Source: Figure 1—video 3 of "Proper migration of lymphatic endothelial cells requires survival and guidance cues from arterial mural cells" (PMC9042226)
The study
The authors image the trunk of living, anaesthetised zebrafish embryos carrying fluorescent reporters, and ask whether mural cells (the cells that sit on the outside of blood vessels) have any bearing on how lymphatic endothelial cells migrate from the horizontal myoseptum.

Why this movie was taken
It is part of the basic description, a repeat with a different set of reporters. The embryo is untreated, Tg(dab2:GALFF);Tg(UAS:GFP);Tg(pdgfrb:mCherry), filmed by confocal microscopy from 2 days post fertilization. Going by the matching figure, grey/white is dab2-driven GFP (lymphatic and venous endothelial cells) and green is pdgfrb:mCherry (strong in mural cells, weaker in surrounding mesenchyme; the paper also reports pdgfrb-driven expression in floor plate and hypochord). Colours are therefore display colours. Arteries have no marker of their own. Single panel, confocal z-stack images. No clock or scale bar is visible in the frames supplied, and the frame interval is not stated.

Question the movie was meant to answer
Where and when do pdgfrb-positive cells and lymphatic endothelial cells appear and move in the trunk, and how do their positions relate over time?

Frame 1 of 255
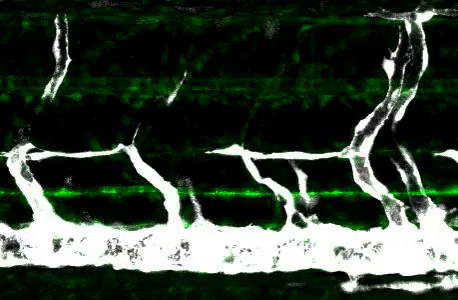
The zebrafish trunk is building its lymphatics from veins, and here the venous sprouts have already delivered cells to the horizontal myoseptum. The dab2 reporter marks the posterior cardinal vein as a thick ventral trunk. In other work, sprouts from this vein either join intersegmental vessels and make them veins, or seed parachordal lymphatic endothelial cells at the myoseptum. Those cells later leave dorsally and ventrally, typically along arterial intersegmental vessels, to build the trunk lymphatics. Arteries carry no marker here, so the dorsal aorta should occupy the dark strip just above the vein.

Both fates seem present. Strands of likely parachordal cells stretch along the myoseptum, still joined to their sprouts, and one sends a fine process dorsally. Toward one end, tall vessels with bright walls around dimmer lumens reach the dorsal trunk, as expected of intersegmental veins.

The strongest pdgfrb signal is a thin continuous line above the presumed aorta, probably hypochord; the weaker band farther dorsally fits floor plate. Neither should be read as mural cells. Only faint pdgfrb streaks rise above the myoseptum, so mural coverage of intersegmental arteries is sparse or still dim. The movie can now test whether pdgfrb-positive cells appear along the routes before the lymphatic cells take them.

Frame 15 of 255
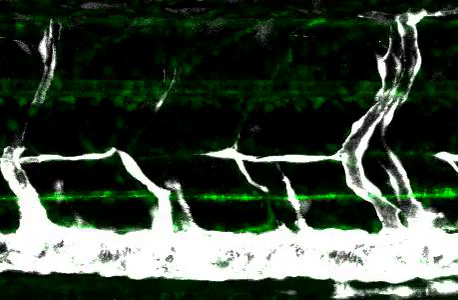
A parachordal sprout is letting go of the vein. The middle sprout ran unbroken to the posterior cardinal vein until late in this interval. Its ventral end now tapers to a free tip near the hypochord level, while its dorsal end stays continuous with the myoseptal strand. This fits a lymphatic precursor withdrawing its venous connection, though a link too thin or dim to detect could remain. The neighbouring strand now reaches the vein, so the junction there has been rearranged rather than simply lost.

Below the free tip, a faint pdgfrb-positive streak runs toward the vein. It was already there before the detachment, so it may be an early mural cell near the root of an unlabelled arterial intersegmental vessel, but mesenchyme is possible.

The myoseptal cells are also probing: one new fine process rises from the middle cell toward a faint dorsal pdgfrb streak, while the process seen earlier on its neighbour has disappeared. These are exploratory filopodia, not yet cell migration.

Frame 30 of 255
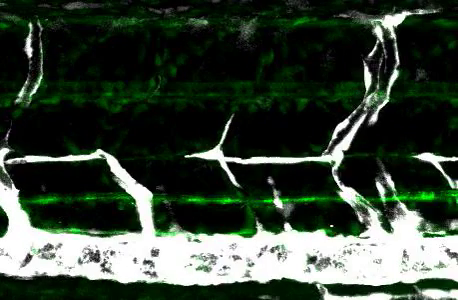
The middle parachordal cell is turning a probing process into a stable dorsal protrusion. The faint process of the last note grew longer and much brighter partway through this interval, then persisted, reaching well above the myoseptum along the faint pdgfrb streak seen there before. That weakens my reading of it as a passing filopodium. It is probably a leading process, but the cell body has not left the myoseptum. The cell's detached ventral tail has shortened a little and still ends just above the ventral pdgfrb streak. Both arms may therefore follow one unlabelled arterial intersegmental vessel, with pdgfrb-positive cells there first.

The neighbouring sprout stays broadly joined to the vein, so release is not synchronous between segments.

Farther along, the near vein has narrowed sharply just below the myoseptum, and its companion has lost its link to the dorsal part. This could be lumen collapse or pruning, but several dim deep structures faded together, so a shift in imaging depth may contribute.

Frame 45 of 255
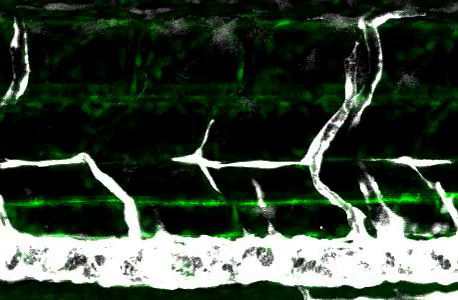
The near vein keeps its connection to the posterior cardinal vein: a slender, evenly calibred tube with a narrow lumen now runs past the myoseptum. This corrects my suggestion that its ventral narrowing might be pruning. The wide part above the myoseptum has slimmed, probably as the vessel remodels or its filling changes. Its dorsal arm no longer visibly reaches the dorsal vessel, which could be disconnection or imaging depth.

The parachordal cell beyond the vein is extending along the myoseptum, sending a fine new process toward the vein while a thin strand still ties it to its sprout. Such processes could eventually bridge segments, though there is no contact yet.

The middle cell has paused. Allowing for the trunk's overall shift, its dorsal process and detached tail are about the same length as before, and its body remains at the myoseptum. Meanwhile, pdgfrb signal in the dorsal trunk has sharpened into two upright streaks about one segment apart, as expected if mural cells are maturing on intersegmental arteries ahead of lymphatic arrival.

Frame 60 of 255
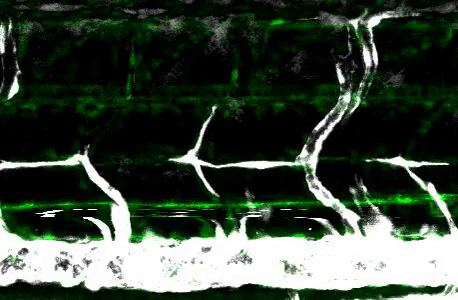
The middle parachordal cell has resumed its dorsal advance, so the pause was temporary. Its dorsal process has lengthened by roughly half, mostly late in the interval, and points toward the lower end of the nearer dorsal pdgfrb streak. The two have not visibly met. This fits growth along an unlabelled artery with mural cells already higher up, but the cell body still sits at the myoseptum and its detached tail is little changed. The neighbouring cell now raises a short spike at its bend while broadly joined to the vein, so probing need not wait for release.

The near vein is maturing: its lumen has opened above and below the myoseptum, and its upper part now meets the dorsal vessel. That argues against lasting disconnection in my last note.

A short stub on the posterior cardinal vein, beside the ventral pdgfrb streak, has lengthened. It stands at or close to the root that the middle sprout left when it detached, so it is probably the old stump growing out again rather than an unrelated new sprout. The arcs repeated beside the vein's branches match embryo movement during scanning, not further sprouts.

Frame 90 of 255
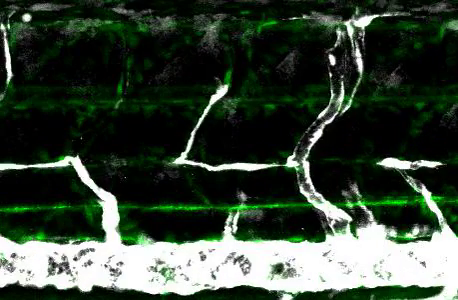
The middle parachordal cell has shifted from probing to probable dorsal migration. Its leading process met the lower end of the nearer dorsal pdgfrb streak midway through the interval. The tip then swelled while the strand behind it slimmed and the myoseptal body shrank to a small corner, as expected if cytoplasm, and perhaps the nucleus, moved forward. The pdgfrb-positive cells were there first, which fits a mural-coated artery as the route but does not prove guidance.

The detached ventral tail first shortened and thickened, then abruptly became a cluster of speckles and vanished. That looks more like fragmentation, perhaps of a separate dying cell, than smooth withdrawal, although the dorsal strand is doubled at the same moment, so movement during scanning may have broken up a retracting tail. A faint pdgfrb line is left along its former path, supporting the idea that both arms followed one artery.

The venous stub has lengthened to about hypochord level, so the vein is growing out again where the middle sprout was once rooted. Beyond the near vein, the parachordal cell has thickened as its link to its sprout has dimmed, possibly preparing for release. The neighbouring cell's spike has largely receded, so that probe was transient.

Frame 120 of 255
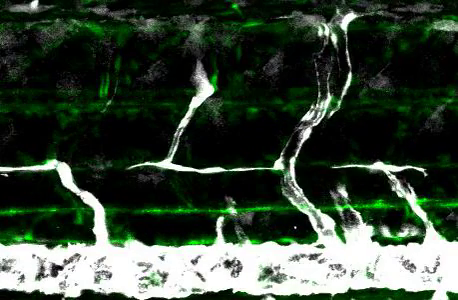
The middle parachordal strand is now advancing along the artery's presumed upper course. Its tip had stalled where it met the dorsal pdgfrb streak. It has since bent dorsally there, and a broad, dimmer extension has climbed above the bend early in the interval, beside pdgfrb-positive cells that were already in place. The strand behind looks thicker at the end only because movement doubles its outline; when single, midway through the second half, it is thinner than before. Cell mass may therefore still be moving forward past the bend, but the strand stays rooted at the myoseptum, so several cells or a lengthening sprout remain possible.

Parachordal cells are also reaching sideways. Late on, the middle group sent a process along the myoseptum toward its neighbour. The cell beyond the near vein steadily extended another toward that vein. Neither has made contact. That cell's link to its sprout has brightened, arguing against imminent release.

The venous stub is slightly shorter, ending just below the hypochord. The next dorsal pdgfrb streak now shows paired lines, perhaps mural cells flanking an arterial wall, though movement could double them.

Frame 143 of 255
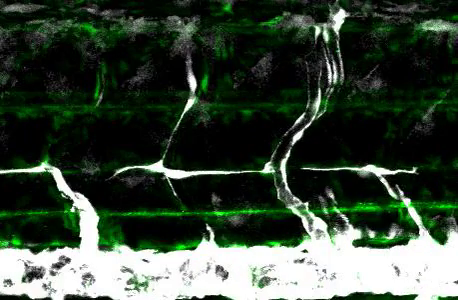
The middle parachordal group is now growing both ways along the presumed artery. A new ventral process emerges early as a nub at the myoseptum, then extends steadily towards the hypochord along the faint pdgfrb line left on the lost tail's path. That line preceded it, so pdgfrb-positive cells again come first, though this does not prove guidance.

Dorsally, the swelling has moved past the bend beside the pdgfrb streak, leaving some thickening at the bend itself, while the strand behind has slimmed early and stayed thin. This strengthens the case for cell mass moving forward, though the strand remains rooted at the myoseptum and no nuclei are visible.

The cell beyond the near vein has lengthened its process by about half, still short of the vein. The venous stub abruptly shortened early and remains low, so it is not steadily invading.

The neighbouring sprout's ventral half has broadened, with a side bump at hypochord level. It may be remodelling or probing, but the jagged edge now suggests movement during scanning.

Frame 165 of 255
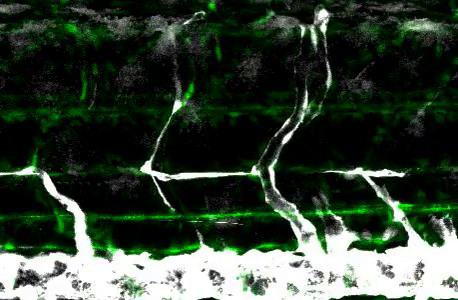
A lymphatic cell of the middle group has probably reached the top of its arterial route and begun to turn along the trunk. The swelling that had passed the bend rides quickly up the strand to just below the dorsal margin early in the interval, as expected of a travelling cell body. A new process then appears at the dorsal margin midway through the interval, at the upper end of the climbing strand, and lengthens sideways. In other work, lymphatic cells migrating dorsally build the dorsal longitudinal lymphatic [PMC10900589]. The strand behind it above the bend has thinned and dimmed, but a second, smaller knot stays at the bend beside the pdgfrb streak, so another cell may be following.

Sideways probing has failed for now. The middle group's process toward its neighbour extends briefly, shortens, then disappears, while the cell beyond the near vein pulls back about half of its vein-directed process. The ventral process along the presumed artery instead brightens and persists, hardly longer.

The neighbouring sprout is smooth again, so its bump and broadening were probably movement. A pdgfrb streak above its bend has sharpened, though that cell has not followed it dorsally.

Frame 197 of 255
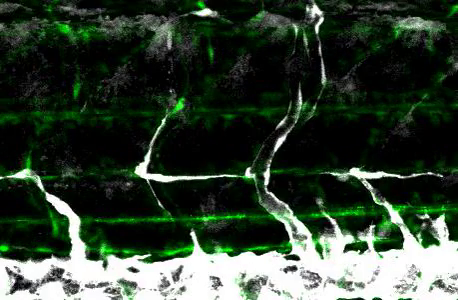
A second lymphatic cell body has probably climbed the presumed artery behind the first. The knot leaves the bend, a spindle-shaped swelling appears halfway up, and it then reaches the strand's top just below the dorsal margin. Meanwhile the process already at the dorsal margin thickens into an elongated body with fine processes on either side, probably the first climber spreading along the trunk. The upper strand is reduced to faint dots, so these cells may be separating from those still rooted at the myoseptum.

The pdgfrb-positive cell also moves. As the knot leaves, it shortens, brightens and shifts toward the myoseptum by about a seventh of its height above it, while other dorsal pdgfrb-positive cells do not shift that way. In other work mural cells migrate along arteries as they spread over them [PMC8537713]; whether the passing lymphatic cell triggered this is unknown.

The ventral process creeps to hypochord level but thins. Beyond the near vein, the parachordal cell steadily extends away from that vein, slimming as it stretches.

The neighbouring sprout narrows just below the myoseptum, possibly approaching release, while a pdgfrb-positive line beside it has become more continuous. The posterior cardinal vein raises another short spike beyond the near vein, and its older stub thickens, so the vein is still active.

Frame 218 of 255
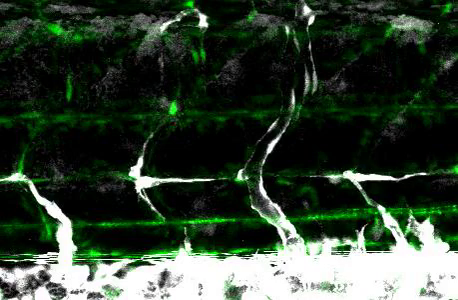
The lymphatic cells at the dorsal margin are now probably linking up. A bright spot appears early above the presumed artery's upper end, where the second climbing body was heading, and late in the interval a thick arch joins it to the compacted cell body farther along. This could instead be one cell spreading back toward the route it climbed; either would be a step toward the dorsal longitudinal lymphatic. The strand left behind fades below the pdgfrb-positive cell while swelling near the myoseptum, as if withdrawing or sending up another cell; the pdgfrb-positive cell holds its new, lower position.

At the myoseptum, the middle group's long strand, which had reached the near vein, steadily withdraws and leaves a gap, so that bridge was not yet stable. Its ventral process still reaches hypochord level and looks thicker at the end only because its outline is doubled. Beyond the vein, the parachordal cell's sprout thins just below the myoseptum, possibly nearing release.

Doubled pdgfrb lines dorsally and jagged venous edges at the end reflect movement, not new mural cells.

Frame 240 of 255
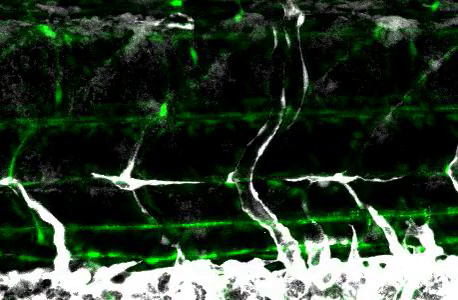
The middle parachordal group has redirected its outgrowth along the myoseptum. The swelling at the base of its dorsal strand flattened as a process emerged early toward the neighbouring sprout; that process lengthened, then persisted, without contact. The strand above is fainter, so the swelling was probably not a further cell starting up the artery, as I suggested. Its ventral process is slim and still ends near the hypochord. Its process toward the near vein wavers, nearly closing the gap before dropping back at the end.

Beyond the near vein, the parachordal cell switches direction, steadily extending toward that vein as its opposite process slims and shortens. A gap remains and its sprout is still attached, correcting my hint of imminent release.

The pdgfrb-positive cell beside the climbing route holds its position, so in this interval the lymphatic cells are the more mobile partners, although that cell had shifted earlier. Patches of pdgfrb signal are also clear just above the vein, where mural cells on the presumed aortic floor would lie. The dorsal lymphatic arch persists until its late doubled, cut-off outline, which is probably movement.

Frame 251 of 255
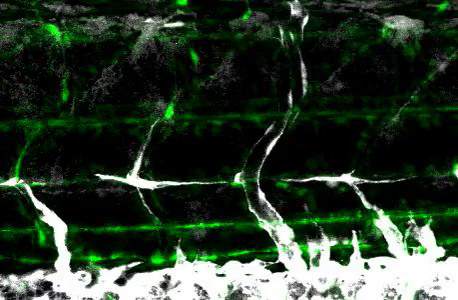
The middle parachordal group is rebuilding its bridge along the myoseptum. Its process toward the near vein lengthens between the early and late parts of the interval and now tapers to the vein's bend. It touches or nearly touches there, though overlap in depth could mimic contact. From the vein's other side, the parachordal cell beyond also extends a finer process inward, narrowing but not closing its gap. The earlier withdrawal was therefore reversible, as expected if segments probe repeatedly before joining.

The group's dorsal strand is again clear up to the pdgfrb-positive cell, so its earlier fading did not mean it was being lost. Regrowth is possible, but the trunk shifted at the same time and a change in imaging depth may contribute. The pdgfrb-positive cell keeps its place, and the ventral process still ends near the hypochord.

The dorsal lymphatic cell now looks like a flatter bar without its doubled outline, supporting movement as that outline's cause. The neighbouring sprout remains attached to the vein.

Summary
At 2 dpf, venous sprouts supply parachordal lymphatic endothelial cells to the horizontal myoseptum, while pdgfrb-positive cells become clearer along presumed, unlabelled arteries. Times are frame numbers because no interval is given, and each image is held for about seven frames, so events are timed only that closely. At frame 1 the middle sprout still joined the posterior cardinal vein; it had apparently detached by 15, and a stub later regrew at or near its old root. Its myoseptal group sent a dorsal process that met a pdgfrb-positive cell at about 75, paused at a bend, then climbed farther from about 98. Two swellings, probably cell bodies, then rode up the route in turn: one reached the dorsal margin by about 158, and a second left the bend at about 180 and reached the top by 195. By 218 an arch joined lymphatic cells or processes there. The detached ventral tail disappeared between 75 and 90; a new ventral process followed by 143 and stopped near the hypochord. Myoseptal processes repeatedly extended and withdrew, and by 251 the middle group again nearly or actually touched the near vein. The neighbouring sprout stayed attached throughout, while the near vein retained a tall, lumenised form typical of an intersegmental vein.

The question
The movie answers it partly. Faint upright pdgfrb streaks were present by frame 45, before the middle lymphatic process reached their level; frames 75–120 show contact and onward growth, and from 158 lymphatic cells reached the dorsal margin. Below, pdgfrb signal also preceded the new ventral process. So pdgfrb-positive cells came first, at least along this route. The cell beside the bend was not fixed: between about 158 and 188 it compacted and shifted toward the myoseptum by about a sixth of its height above it, far less than the lymphatic cells travelled, then held that position. Its peak pdgfrb signal about doubled from 60 to 240 while the hypochord stayed similar, as expected of a maturing mural cell, though compaction contributes. Without an arterial marker, mural identity is inferred; faint signal may be perivascular fibroblasts, a few of which become pericytes [PMC7644104]. One principal route and no perturbation cannot show that mural cells guide migration.

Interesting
1. The neighbouring sprout gained a pdgfrb-positive line above its bend (clear from about 165), yet sent no lasting dorsal branch. Mural cells may be insufficient without venous release, or the movie ended too early. Moderate confidence in the observation, low in the cause. Test: longer imaging with an arterial marker, and laser-severing the sprout.

2. The climbing tip paused beside a pdgfrb-positive cell (75–90), a second lymphatic knot waited there (150–173), and the pdgfrb-positive cell shifted toward the myoseptum as that knot left. The cells could exchange signals or compete for space on the artery, or the bend could slow growth and the shift be coincidental. Moderate to high confidence in the pauses and shift, low in the mechanism. Test: ablate that single cell, and compare pauses and mural cell shifts across many segments with nuclear labels.

3. The vein kept raising short stubs that did not reach the myoseptum (53–251), one of them at or near the detached sprout's old root. They could be abortive lymphatic sprouts or stumps, restrained or lacking growth signals. Moderate confidence in the regrowth, low in the cause, since movement distorts venous edges. Test: image Prox1 and Vegfc-response reporters, and raise Vegfc locally.

